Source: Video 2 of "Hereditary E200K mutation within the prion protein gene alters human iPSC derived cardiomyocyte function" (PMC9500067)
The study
The authors differentiate cardiomyocyte cultures from human induced pluripotent stem cells of a donor carrying the PRNP E200K prion-disease mutation, three control donors with no known disease mutation, and a Down Syndrome donor. They also use CRISPR-edited lines, and compare electrical activity, cell health and mitochondrial function.

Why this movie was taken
It is part of the first visual check of the differentiated cultures. The caption gives only the video number. From the file order and the list in the text, it is most likely the second of three control-donor videos; which control line is not stated, and the numbering in the text does not match the file numbers. It is a single brightfield view of a living culture on an inverted microscope, with no fluorescent marker and no stated drug treatment. Data in the paper are from day 14 of differentiation unless otherwise stated. Frame interval, duration and scale are not given.

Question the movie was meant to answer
Does the culture show visible contractile movement, and if so, where in the field and with what rhythm?

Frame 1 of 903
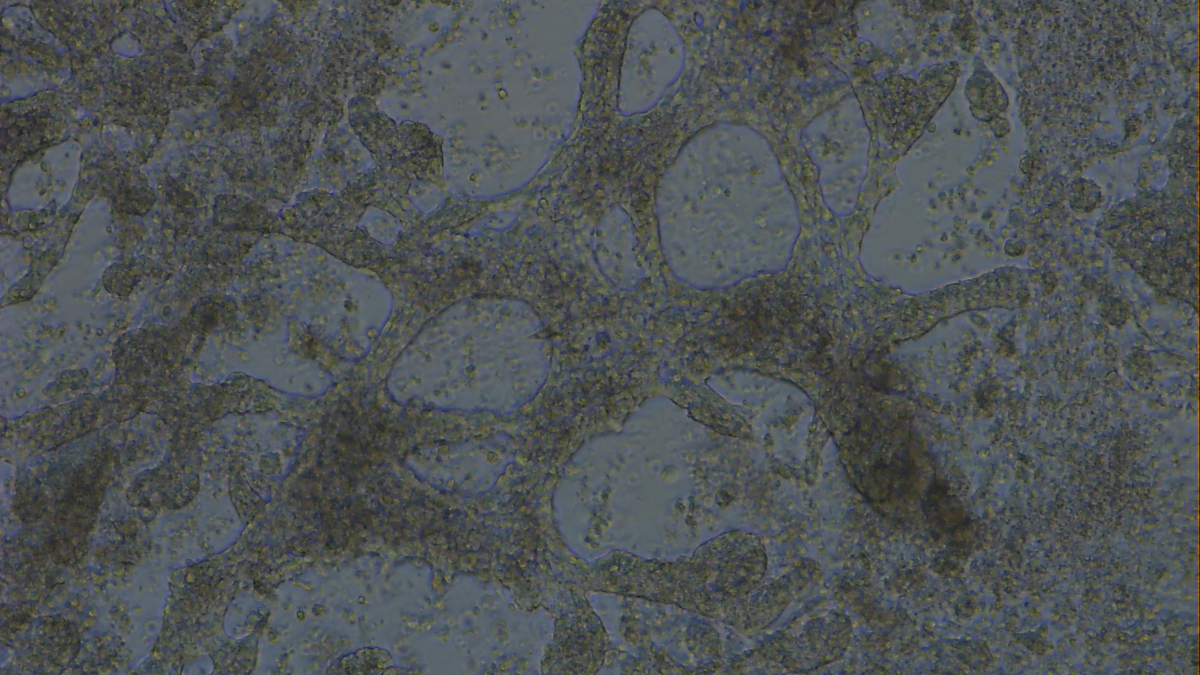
This culture is a living sheet of human iPSC-derived cells, probably control-donor cardiomyocytes mixed with non-muscle cells, which brightfield alone cannot tell apart. The cells have pulled together into a continuous network: thick strands and dense, light-blocking piles, probably several cells deep, enclose smooth-edged, rounded openings where only scattered round cells or debris remain. Such concave, taut-looking rims suggest that the strands carry tension between anchor points, through actomyosin and cell-cell adhesion, although uneven growth or partial detachment could also leave gaps.

In cardiomyocytes generally, a spontaneous action potential opens L-type calcium channels, calcium triggers more release from the sarcoplasmic reticulum, and sarcomeres shorten until calcium is pumped back. Gap junctions pass the depolarisation on, so a connected network can beat as one, while poorly coupled islands keep their own rhythm. The bridges between openings therefore offer likely routes for both current and force, and their free rims should reveal shortening most clearly.

The movie asks whether this tissue contracts, where, and how regularly. A single frame shows an intact, interconnected culture but cannot say whether it is at rest or mid-beat, nor which strands contain working muscle.

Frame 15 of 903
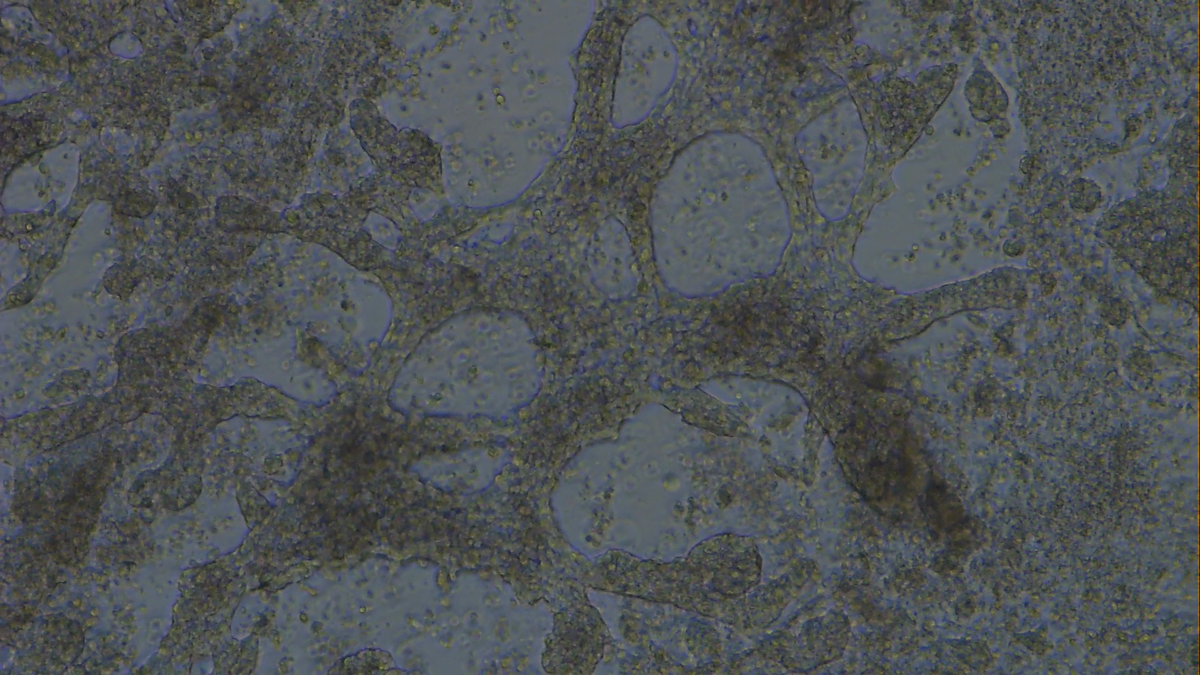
The network contracts: tissue around the central openings is drawn toward the base of the dense pile. The central oval opening shrinks by roughly an eighth and its upper rim sinks by more than 1% of the field width, while the larger round opening's rims follow. Cells at the far side of the field, beyond the ridge, stay still, so this is local shortening rather than stage drift.

The pull is staggered. The pile and the oval's lower rim move first and peak near frames 9–11; the upper rim peaks at 13, when the pile side is already returning. The thick dark ridge starts to shift toward the centre only by frames 13–15. Well away from it, beyond the opening on the oval's other side, a dense cell sheet begins the movie slightly displaced and settles as the centre contracts, so it may have been active earlier.

Most likely, a spreading action potential raises calcium in coupled cardiomyocytes and their sarcomeres shorten in sequence. The pile itself is displaced by about 1% of the field width, so it is not a fixed centre, and moving strands may be passive. One incomplete cycle gives no rhythm.

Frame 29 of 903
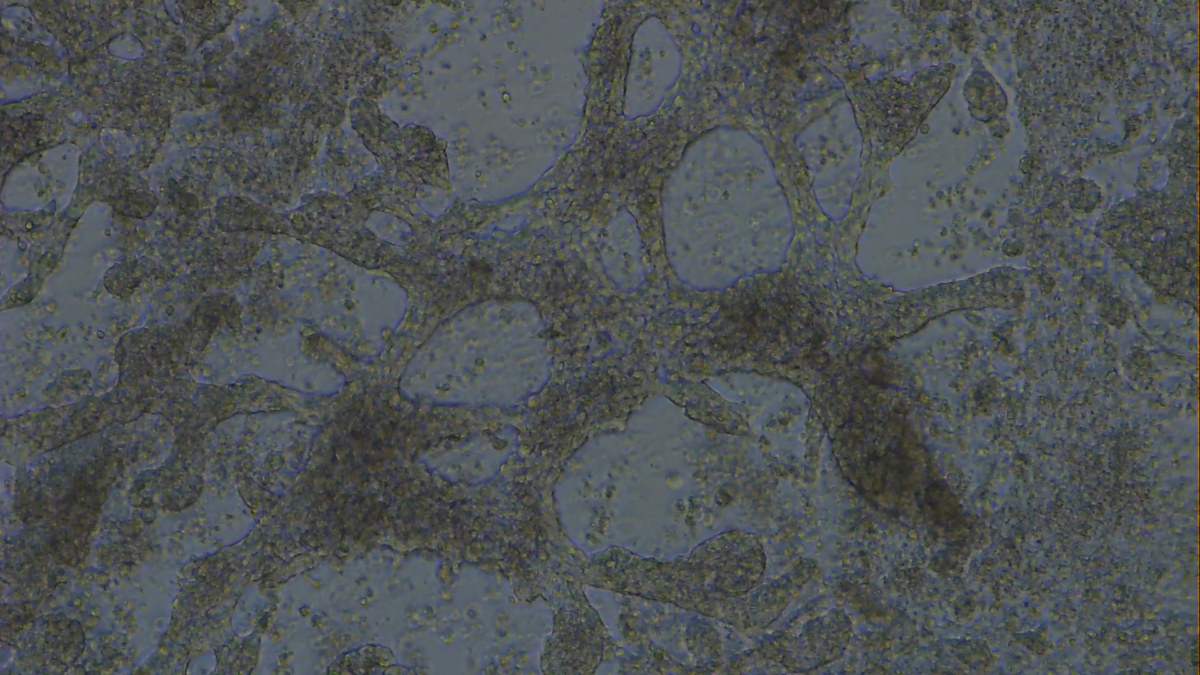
The first pull ends, but the tissue does not simply go back to rest: it swings past its starting position. Most of the recoil falls between frames 15 and 20; then the pile and the oval's lower and outer rims keep drifting away from the pile's base, and by frame 29 lie well beyond where they began. The oval travels toward the round opening with little change in size.

On the opposite side, the thick dark ridge shifts toward the centre by nearly 1% of the field width by about frame 20 and stays there, and the far side of the round opening stays displaced centrally too. The round opening narrows because its near rim springs back while its far rim is held. Tissue is therefore converging on the centre from both sides.

Calcium removal by SERCA and sodium-calcium exchange, with release of cross-bridges, would explain the fast recoil. Converging motion held on the opposite side is hard to explain by recoil alone, so muscle between the oval and round openings is probably shortening later and for longer. The pile is thus unlikely to be the only motor. No second beat begins by frame 29.

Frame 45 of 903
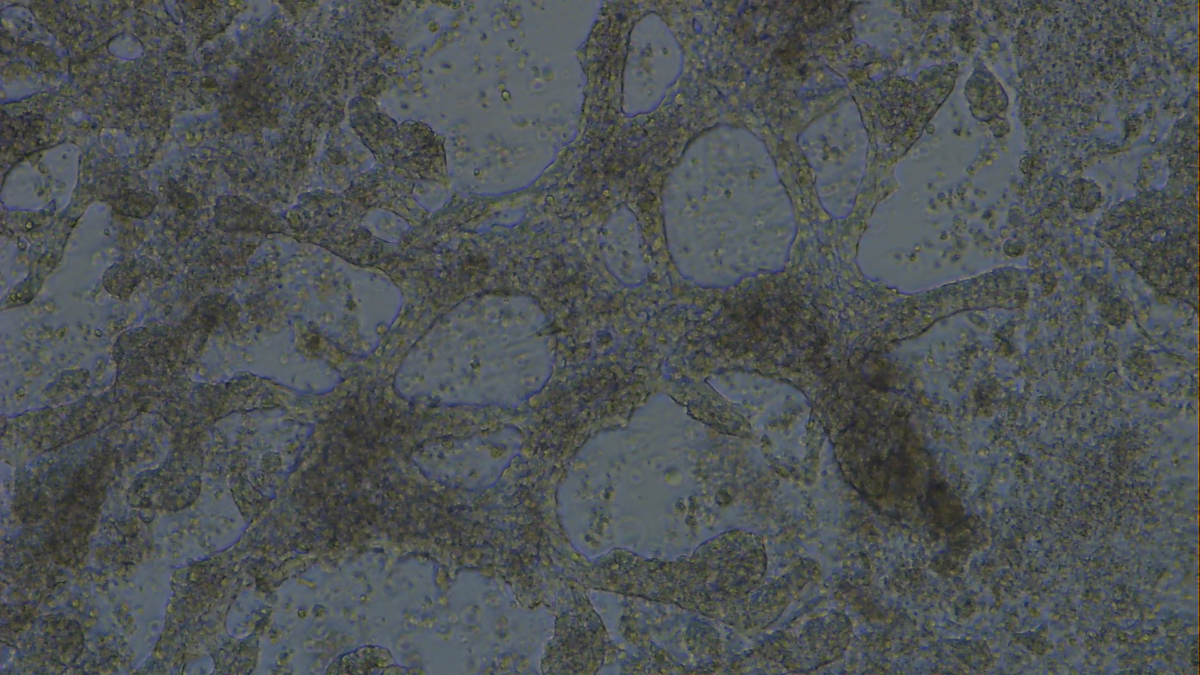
The late phase of the first beat peaks and then lets go. From frame 29 to about 37 the oval's rims and the small opening beneath it keep drifting away from the dense pile, while the ridge stays held toward the centre; the oval is near its smallest here, almost a fifth below its later open size. From about 37 to 45 everything moves back together: the oval's lower and outer rims return toward the pile, the strand on the side away from the round opening shifts outward, the openings enlarge, and the ridge slides back toward its own end. The upper rim stays raised a little longer.

Because both sides release at the same time, the simplest reading is relaxation of one sustained contraction in the tissue between them, not a new beat. Probably the cardiomyocytes there were activated after those near the pile, or hold their calcium and force for longer; brightfield cannot separate these. Stretched strands and attachments outside the shortened region would then draw it open again.

One beat therefore has two parts, a brief pull toward the pile's base and a longer pull the other way. It does not yet give an interval.

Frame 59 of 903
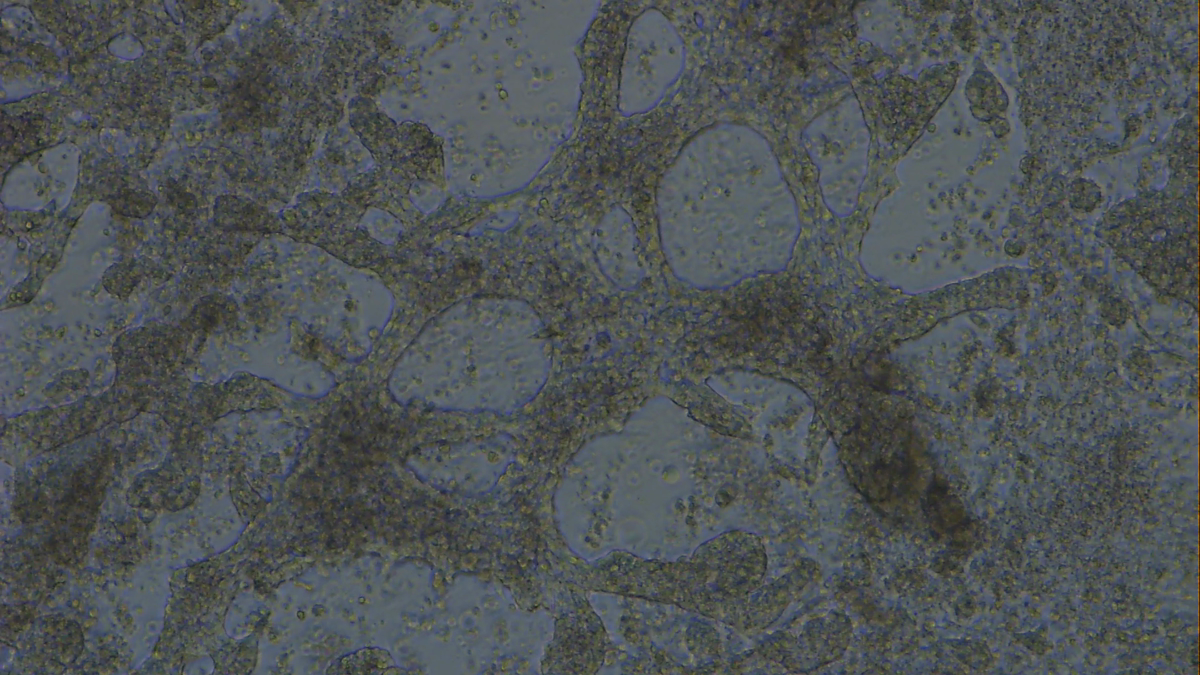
The central network finishes relaxing and comes to rest. From frame 45 the upper rim sinks the last little way, the oval and the small opening beneath it settle back toward the pile, and the ridge completes its return. Most of this is over by about frame 53, and the tissue then holds almost still through frame 59, in nearly the posture it had at frame 1. This stillness is probably diastole, with calcium low and cross-bridges detached, rather than a held contraction.

The openings are at their widest here. The oval has regained the area it lost, and the round opening has widened because its near rim moves back toward the pile while its far rim moves the opposite way. Strands outside the contracting region, stretched during the beat, would supply the restoring pull. That far side is therefore not a fixed anchor; it was drawn in during the beat and now released.

From first pull to rest, the first beat lasts a little under 50 frames. Only one beat has been seen, so there is still no interval.

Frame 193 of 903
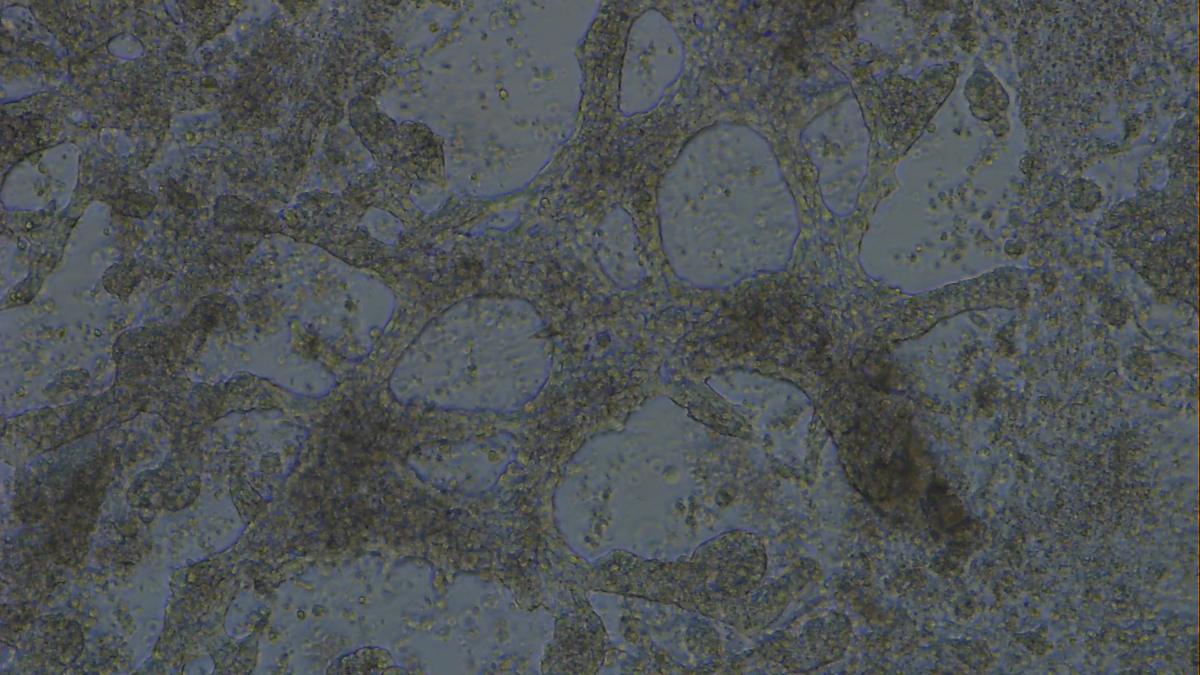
The culture keeps beating without visible remodelling: at frame 193 the strands and openings have almost regained their layout at frame 59, so the tissue returns elastically to the same posture after each beat.

After a long rest, a second pull begins near frame 89, and a third near 147. In the third, the tissue sits near rest at 135–142, is drawn toward the dense pile by 149–153, swings past its starting position by 163–177 with the oval narrowed and the ridge held toward the centre, and settles by 193. The two-part beat therefore repeats closely.

The dense cell sheet on the side far from the ridge moves first. It shifts by a small amount, near 79 and again near 135, about 10–12 frames before the centre, and releases as the central pull peaks. A distant sheet that moves before the centre cannot be dragged by it, so these beats probably start in or near that sheet and spread through coupled cells toward the pile and then the ridge.

The intervals between pulls are about 82 and 58 frames, so the rhythm already looks uneven.

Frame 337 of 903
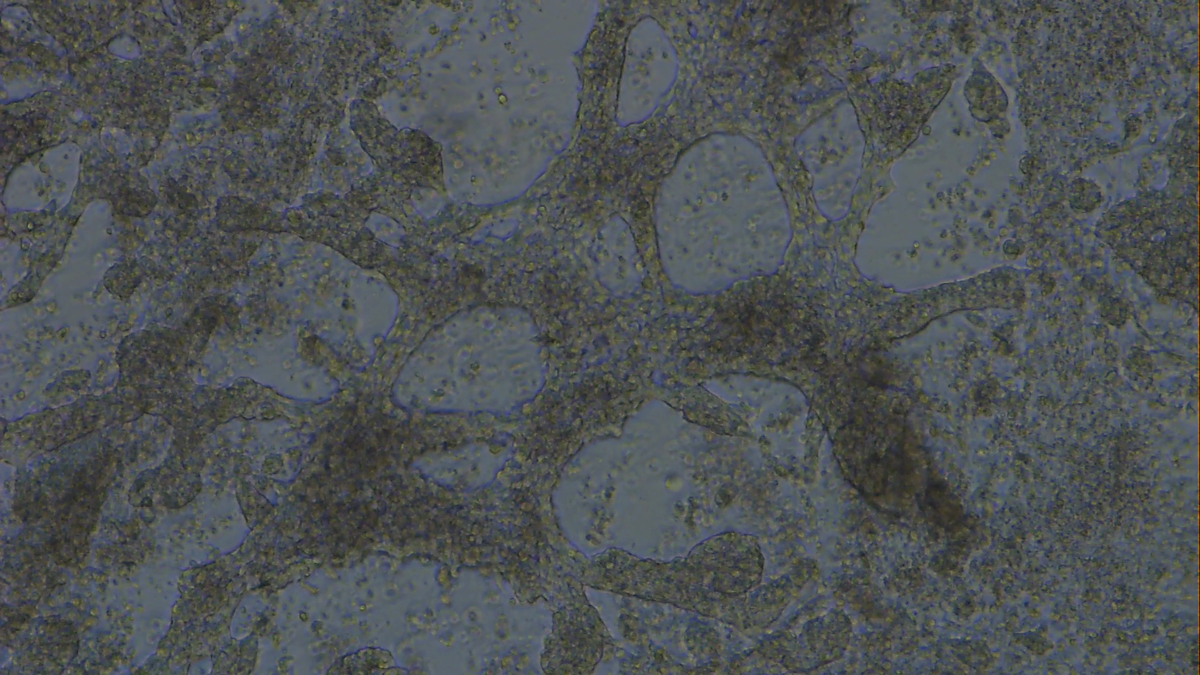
The culture still beats with no visible remodelling, but its beats now start somewhere else. Pulls begin near frames 213, 263 and 327. In each, the earliest movement is no longer in the distant cell sheet: clearest before 213 and 327, the pile and the strip beneath the small opening shift first, toward the tissue at the foot of the large lower opening. The oval's lower rim follows, then its upper rim, and the distant sheet moves only about 8–16 frames after the centre begins.

The pile side is also pulled in a different direction. It no longer swings outward, away from the round opening, although the oval's upper and far rims sink about as far as before. At 279–286 the network is in its late, opposite phase, which peaks near 297 and resettles by 317–323. Frame 337 catches the quick recoil after the pull that peaked at 333.

Reversal of the order points to a second pacemaking site near the base of the pile taking over, with the wave reaching the old leading region last. A changed conduction path is also possible, and brightfield cannot show the electrical source. Intervals in this stretch are about 66, 50 and 64 frames.

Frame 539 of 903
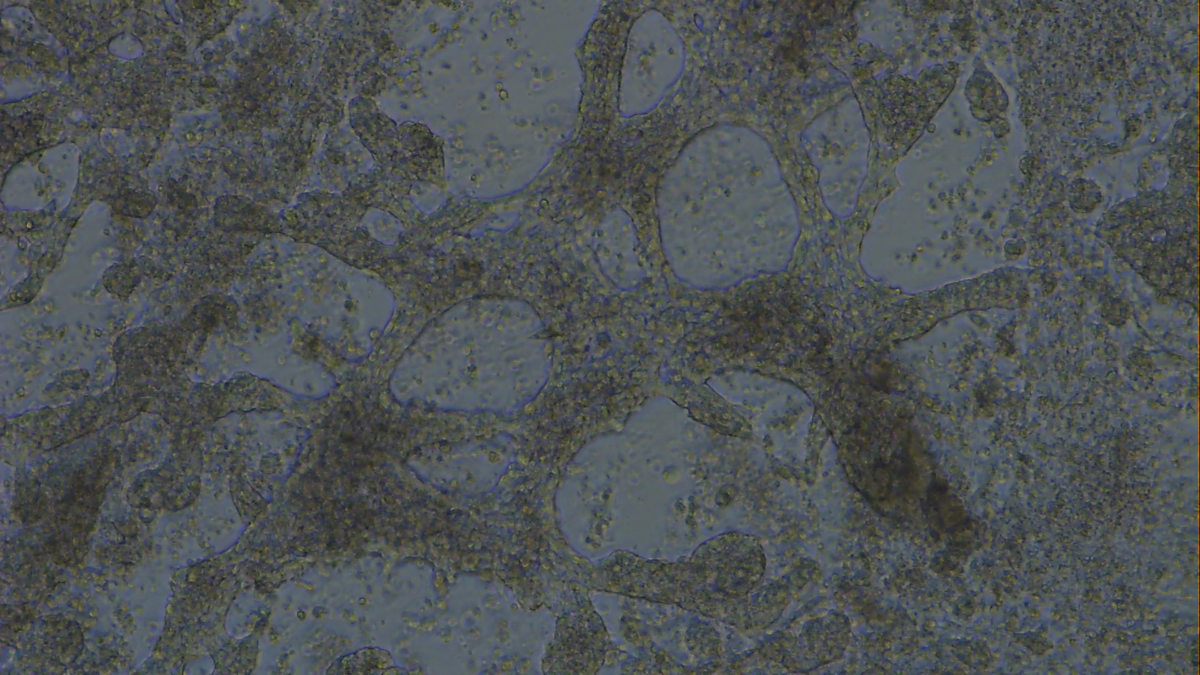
The culture is still beating with no sign of remodelling or lost attachment: at frame 539 the same strands border the same openings, with the network nearly at rest.

Four pulls have peaked since frame 337 or just before it, with new ones starting near 373, 431 and 487. Each keeps the order set up earlier: the base of the pile leads and the distant cell sheet follows, about 14–18 frames after the centre. In the latest beat the oval's lower rim is drawn toward the pile by 489 and the upper rim by 493–495. The tissue recoils by 503, then keeps drifting away from the pile until about 521, with the ridge held toward the centre. The round opening's far side lets go first, near 521–525; the oval's near side and the ridge follow, and the tissue has almost resettled by 539.

The slow drift is thus the sustained second phase of the beat and not a relaxed interval. Pulls come about 46, 58 and 56 frames apart, closer together than when the distant sheet led, so the tissue has little time to rest between them. This fits a faster site near the pile capturing the rest of the network.

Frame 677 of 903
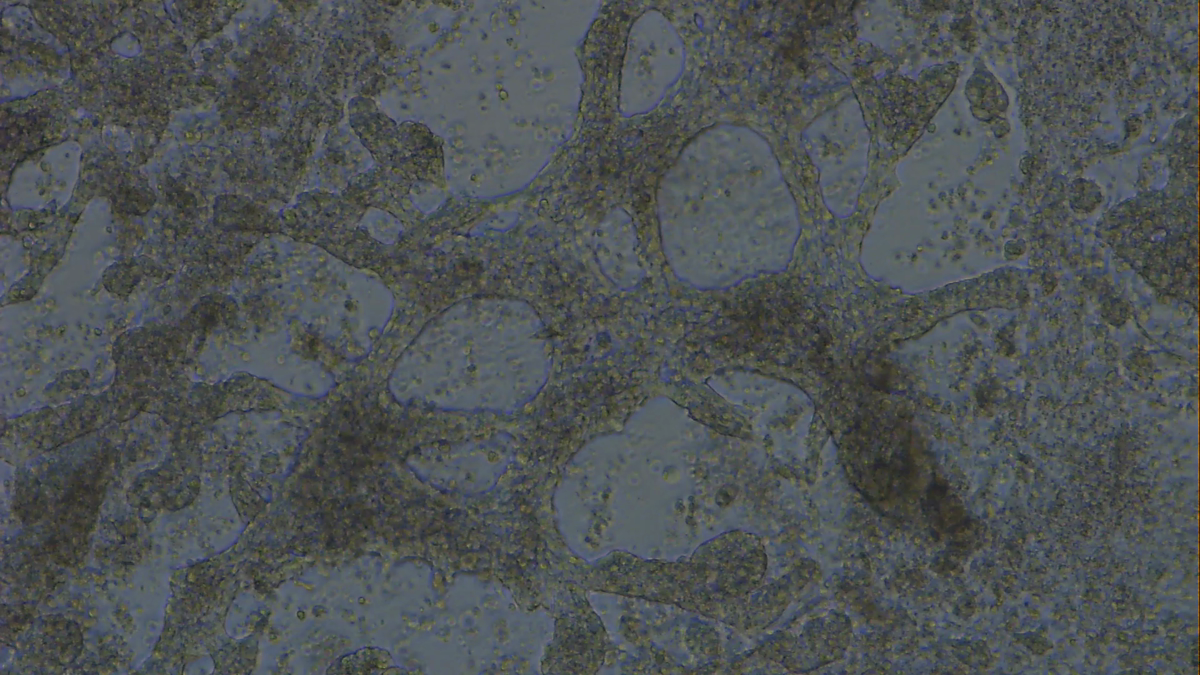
The culture keeps its contractile function and architecture: at frame 677 the same strands border the same openings as at 539, in almost the same posture. What changes is where the beat begins.

One more pull starting at the pile's base begins near 541. The network then relaxes and stays still for roughly 25–30 frames before the next pull near 627, a gap of about 86 frames. That next beat is led by the distant cell sheet, which moves from about 617, ten frames before the centre. The strand near the pile follows by 627, and the oval's upper rim is pulled down sharply by 633. The pile side again swings outward, as it did early in the movie. The tissue recoils by 641, drifts steadily away from the pile to about 659 with the ridge held toward the centre, and eases back by 671–677.

Probably the site near the pile failed to fire or its wave was blocked, and the slower site near the sheet then had time to drive the network. In neonatal rat cardiomyocyte layers, activation sites also change location spontaneously (PMC4452796). The movement alone cannot show which mechanism applies here.

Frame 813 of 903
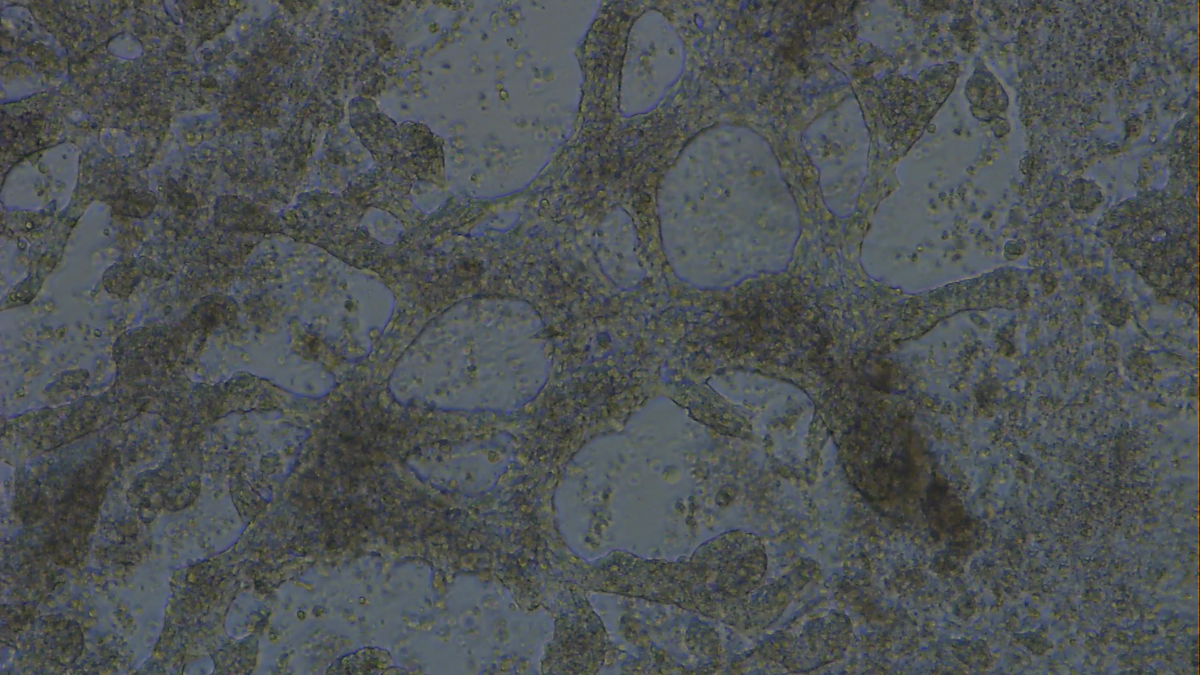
The culture keeps contracting on unchanged architecture: at frame 813 the central strands and openings match 677 closely, so attachments and elastic recoil have held up.

Two pulls begin in this stretch, near 685 and 765, both led by the distant cell sheet about 10–12 frames ahead of the centre. Before the second the tissue is almost still at 755, while the sheet is already shifting. By 765–769 the oval and small openings are drawn toward the dense pile. The quick recoil is complete by 777, consistent with calcium removal and cross-bridge release. The pile side then drifts away to about 795, with the ridge held toward the centre; the oval's upper and far rims lift last, by 799, and everything resettles by 813.

The peak of this late phase trails the pull by about 26–30 frames, much as in earlier beats, although the interval between beats varies. A constant lag suggests that it belongs to each beat, as late shortening or long-held force, and is not a separately paced rhythm.

The intervals are about 58 and then 80 frames. The short gap followed by a long one argues against any steady period.

